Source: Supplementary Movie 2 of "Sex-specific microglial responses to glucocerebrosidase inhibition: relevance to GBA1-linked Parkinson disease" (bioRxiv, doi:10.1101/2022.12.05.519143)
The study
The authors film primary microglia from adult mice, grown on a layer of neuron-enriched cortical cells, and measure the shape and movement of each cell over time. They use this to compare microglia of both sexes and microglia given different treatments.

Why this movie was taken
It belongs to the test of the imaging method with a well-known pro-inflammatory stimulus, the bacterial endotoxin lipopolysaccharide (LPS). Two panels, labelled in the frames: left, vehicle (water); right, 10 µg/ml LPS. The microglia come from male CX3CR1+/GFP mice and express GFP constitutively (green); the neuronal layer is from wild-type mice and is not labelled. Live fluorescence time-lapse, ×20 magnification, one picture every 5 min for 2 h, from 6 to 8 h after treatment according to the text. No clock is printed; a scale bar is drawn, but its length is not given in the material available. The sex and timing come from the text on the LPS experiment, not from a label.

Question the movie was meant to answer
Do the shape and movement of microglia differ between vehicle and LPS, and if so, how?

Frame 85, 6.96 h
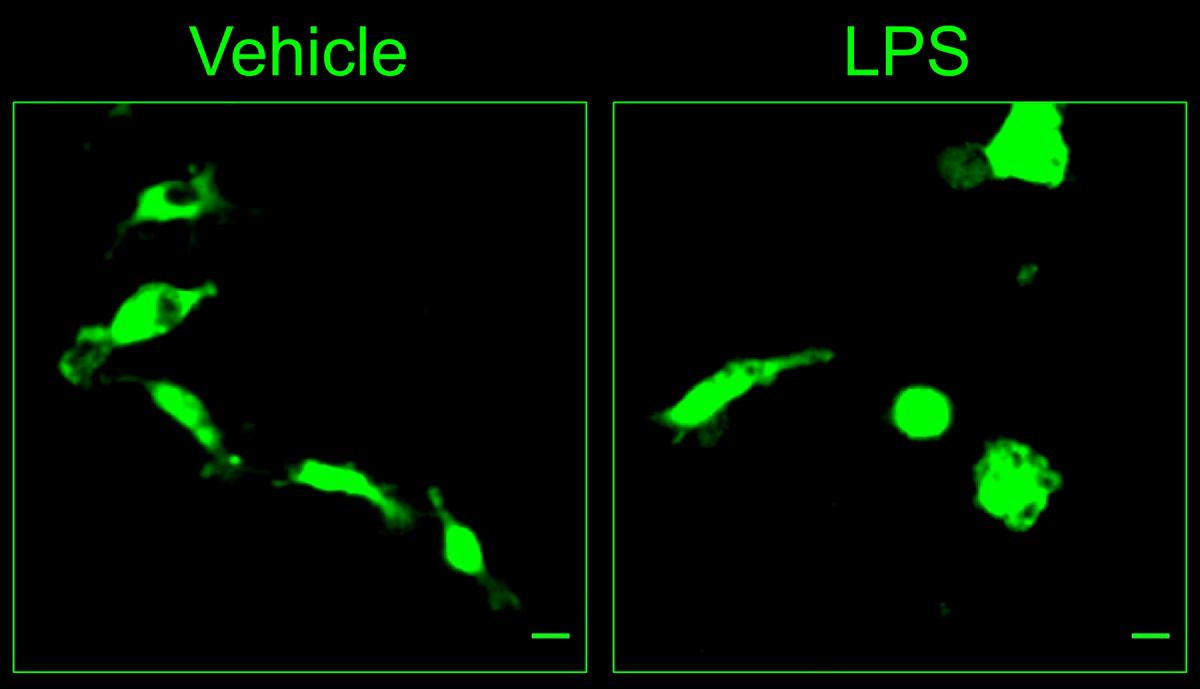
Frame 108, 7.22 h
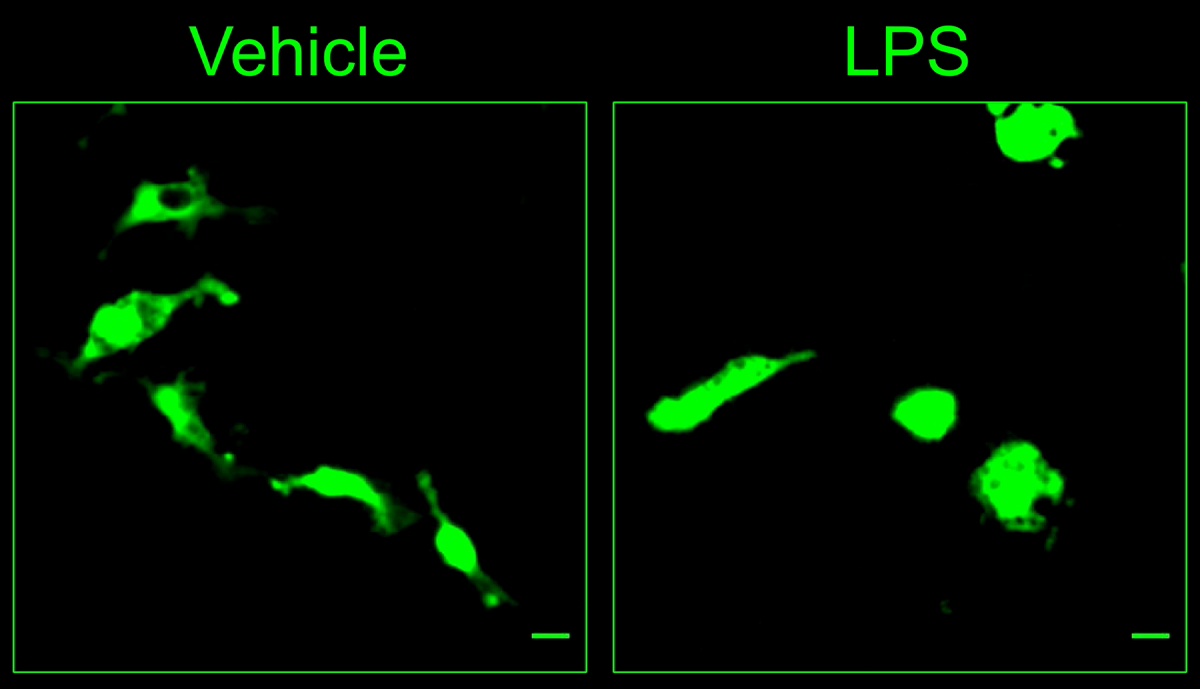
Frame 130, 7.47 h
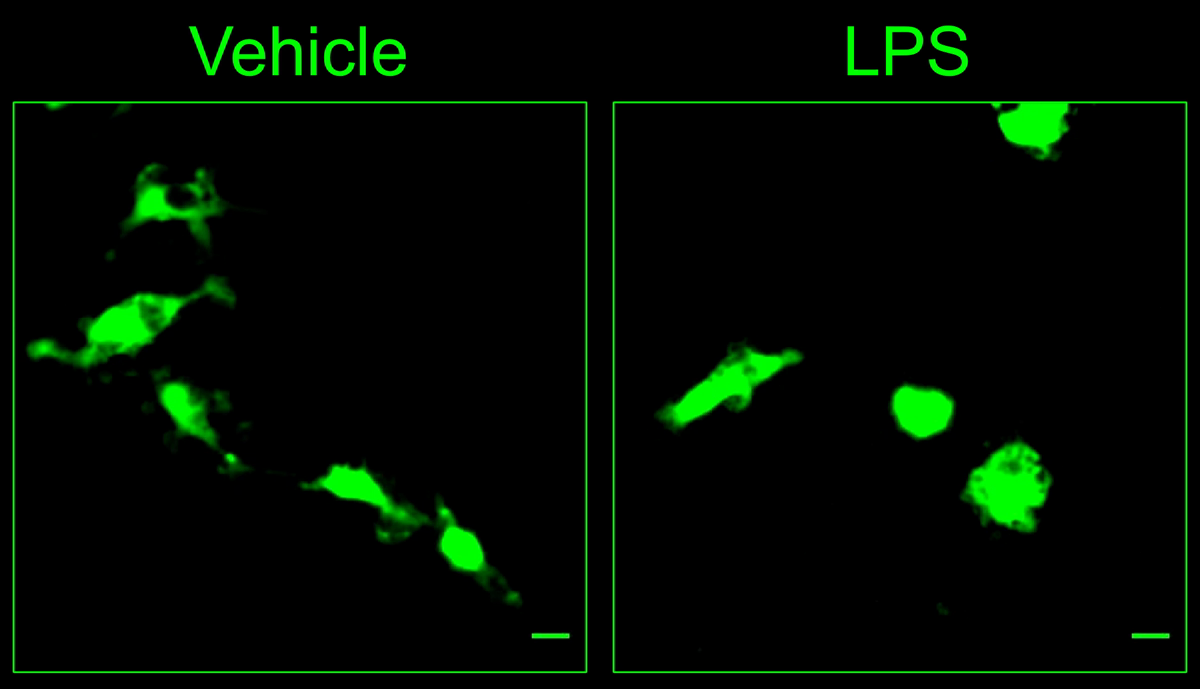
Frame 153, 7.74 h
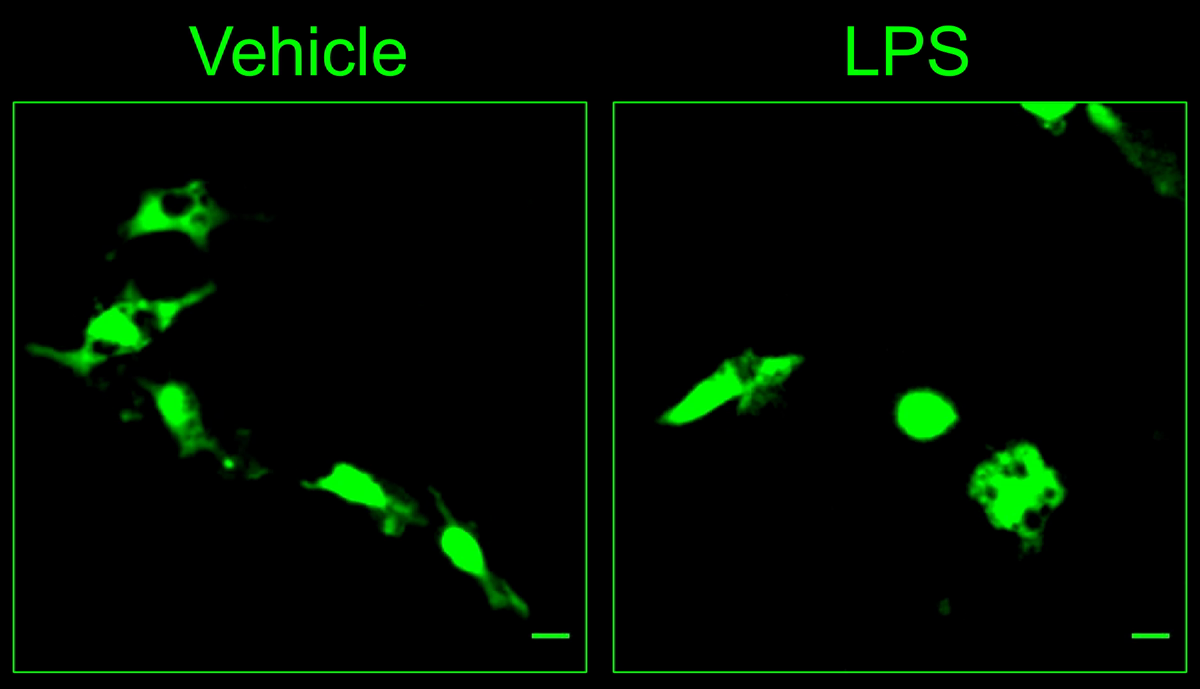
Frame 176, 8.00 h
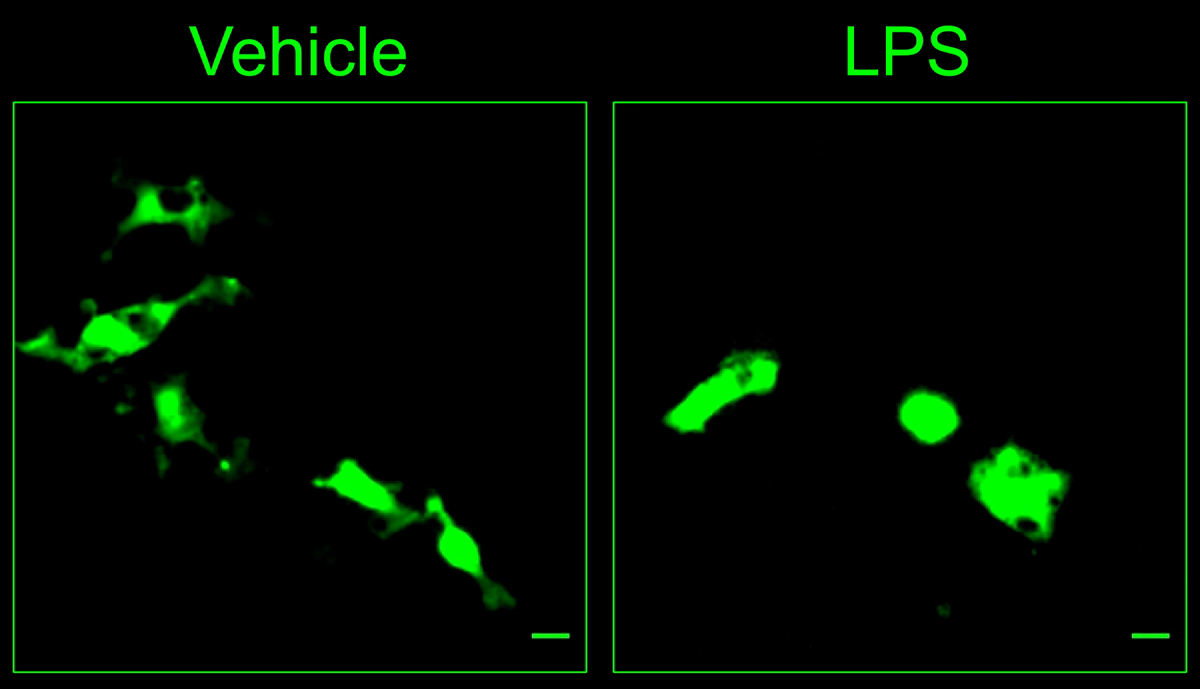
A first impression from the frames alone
The only slender LPS cell shortens progressively in the last 50 minutes, a possible within-cell amoeboid conversion. Seen: from 6.00 to about 7.14 h the cell keeps switching its active end, but its overall length stays roughly constant. After the flank-finger and loop burst at 7.14 h it loses its thin tip and shortens in a nearly steady trend. By 7.83-8.00 h it is a stubby body, by eye about a third or more shorter. The notes record the lost tip but not this two-phase course. It matters because the LPS contrast otherwise rests on differences already present at 6 h, whereas this cell serves as its own control. Known: LPS can make microglia amoeboid. Inference: this may be a late responder whose long-lived process, perhaps microtubule-supported, collapses after a period of unstable polarity. Spontaneous retraction is equally possible in one cell.

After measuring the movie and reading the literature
One LPS microglia shortens; so does a control
One long microglial cell given bacterial endotoxin really does pull in its arm and shorten by about a third in the last 50 minutes, but 1 of 5 untreated cells in the same movie ends up similarly shortened and another shortens and grows back, so the movie cannot show that the endotoxin caused it or that it is permanent.

What the movie cannot test comes first: it has no frames before treatment or after 8 h, no cytoskeletal marker and one field per condition. Cause, permanence and mechanism are therefore untested.

What is seen is real. Reduced to its 24 true pictures, the one elongated LPS cell has a longest length of 201 ± 12 px until 7.13 h, with one dip and recovery, then ends at 132-138 px, a loss of a third. A flat-then-falling fit beats a straight line and a step, with the break at picture 14 (range 11-16). Solidity rises, most loss is at the upper-right process, and the summed displayed signal hardly changes, so the process seems drawn into the body. Saturation and a clipped background limit that. Against a freely wandering length the fall is only borderline (P 0.04-0.05), so a distinct switch is not secured.

The inference to LPS does not follow. In the same movie 1 of 5 vehicle cells (v4) shortens one way by 38%, and another (v2) shortens and regrows past 200 px. Counting one-way shortening gives 2 of 3 LPS cells that stay in view and 1 of 5 vehicle cells, too few to separate the groups. v2 shows that a cell still short when filming stops may yet recover.

Several measurements favour the first reader. v4 begins two-lobed, so its early fall may not be the same event. In the matched late window the LPS cell falls most, 0.67 against 0.78 for v4. The centre LPS cell also rounds and stays round, although the third LPS cell shows no net shortening. The source reports a solidity rise of about 13% over many cells. I therefore give spontaneous retraction only a narrow lead, about 50% to 43%.

The source plots medians, variation and class percentages (Figs 1, 2 and 4) and no course for any cell. The phenomenon is already published: rod-shaped mouse microglia become amoeboid within 30 minutes of the same LPS dose, while PBS controls do not change. What is left as new is one late single-cell trace. The proposed microtubule collapse has no evidence here, and published work describes rebuilding into a radial array.

Decisive test: follow many LPS and vehicle cells from before treatment to 12 h and compare rates of process loss without regrowth.

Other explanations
(a) Late LPS-driven rounding; about 43%. For: the centre LPS cell also rounds, 95-99 to 57-60 px at threshold 120 by pictures 7-9, and stays round; the paper reports solidity up about 13% with LPS over many cells; LPS turns rod microglia amoeboid elsewhere. Against: the third LPS cell in view (vacuolated) shows no net shortening (102 to 99 px at threshold 120); v4; and published conversion takes about 30 min, not 7 h. (b) Display or focus artefact; about 3%. Against: result is independent of threshold and summed signal is preserved; the vacuolated neighbour does not dim overall. (c) Contact, damage or early death; about 4%, not tested. Microtubule collapse is a mechanism within (a), untested here; the side-protrusion burst at picture 14 coincides with the break, but that is one event.

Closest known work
Nearest: PMC4250916 (opened in passages): mouse primary bipolar/rod microglia, same 10 µg/ml LPS, become amoeboid within 30 min and stay so for at least 5 h; PBS cells unchanged. Same: elongated microglia round up under LPS. Differs: scratched laminin, no neurons, much earlier; its time-lapse, as described in those passages, was of migration without LPS. Left as new: only a single-cell length trace at 7-8 h, n = 1. PMC4917827 (passages) repeats the 30 min conversion. PMC5415568 (review, passages) treats rods as possibly transitional. PMC10562429 (passages): after LPS microtubules are rebuilt into a radial array, plus-tip tracks peaking at 4 h as shape becomes more amoeboid. PMC9913749 (passages): the published source. PMC5145874 (passages): LPS favours elongation in BV2 cells, so direction depends on the system.

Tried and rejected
Threshold 60 or no gap bridging breaks the thin neck and gives false short lengths at pictures 4-7 (131-152 px); bridged values used. Fixed-mean noise rejected; wandering-length null not clearly rejected (P 0.04-0.05). Three v2 values of 524 px were the panel frame line; re-cropped, and picture 19 may include touching v1. v4 at threshold 60, picture 24, merges with v5 and was ignored. Centre LPS cell at thresholds 30 and 60 merges with its vacuolated neighbour at picture 3 and then appears to follow it; discarded, threshold 120 used. Top-right LPS cell leaves the field, so its trace is unusable. Corrected from my first draft: 'no similar loss in other LPS cells' had not been measured then; one of the two others in view does shorten.

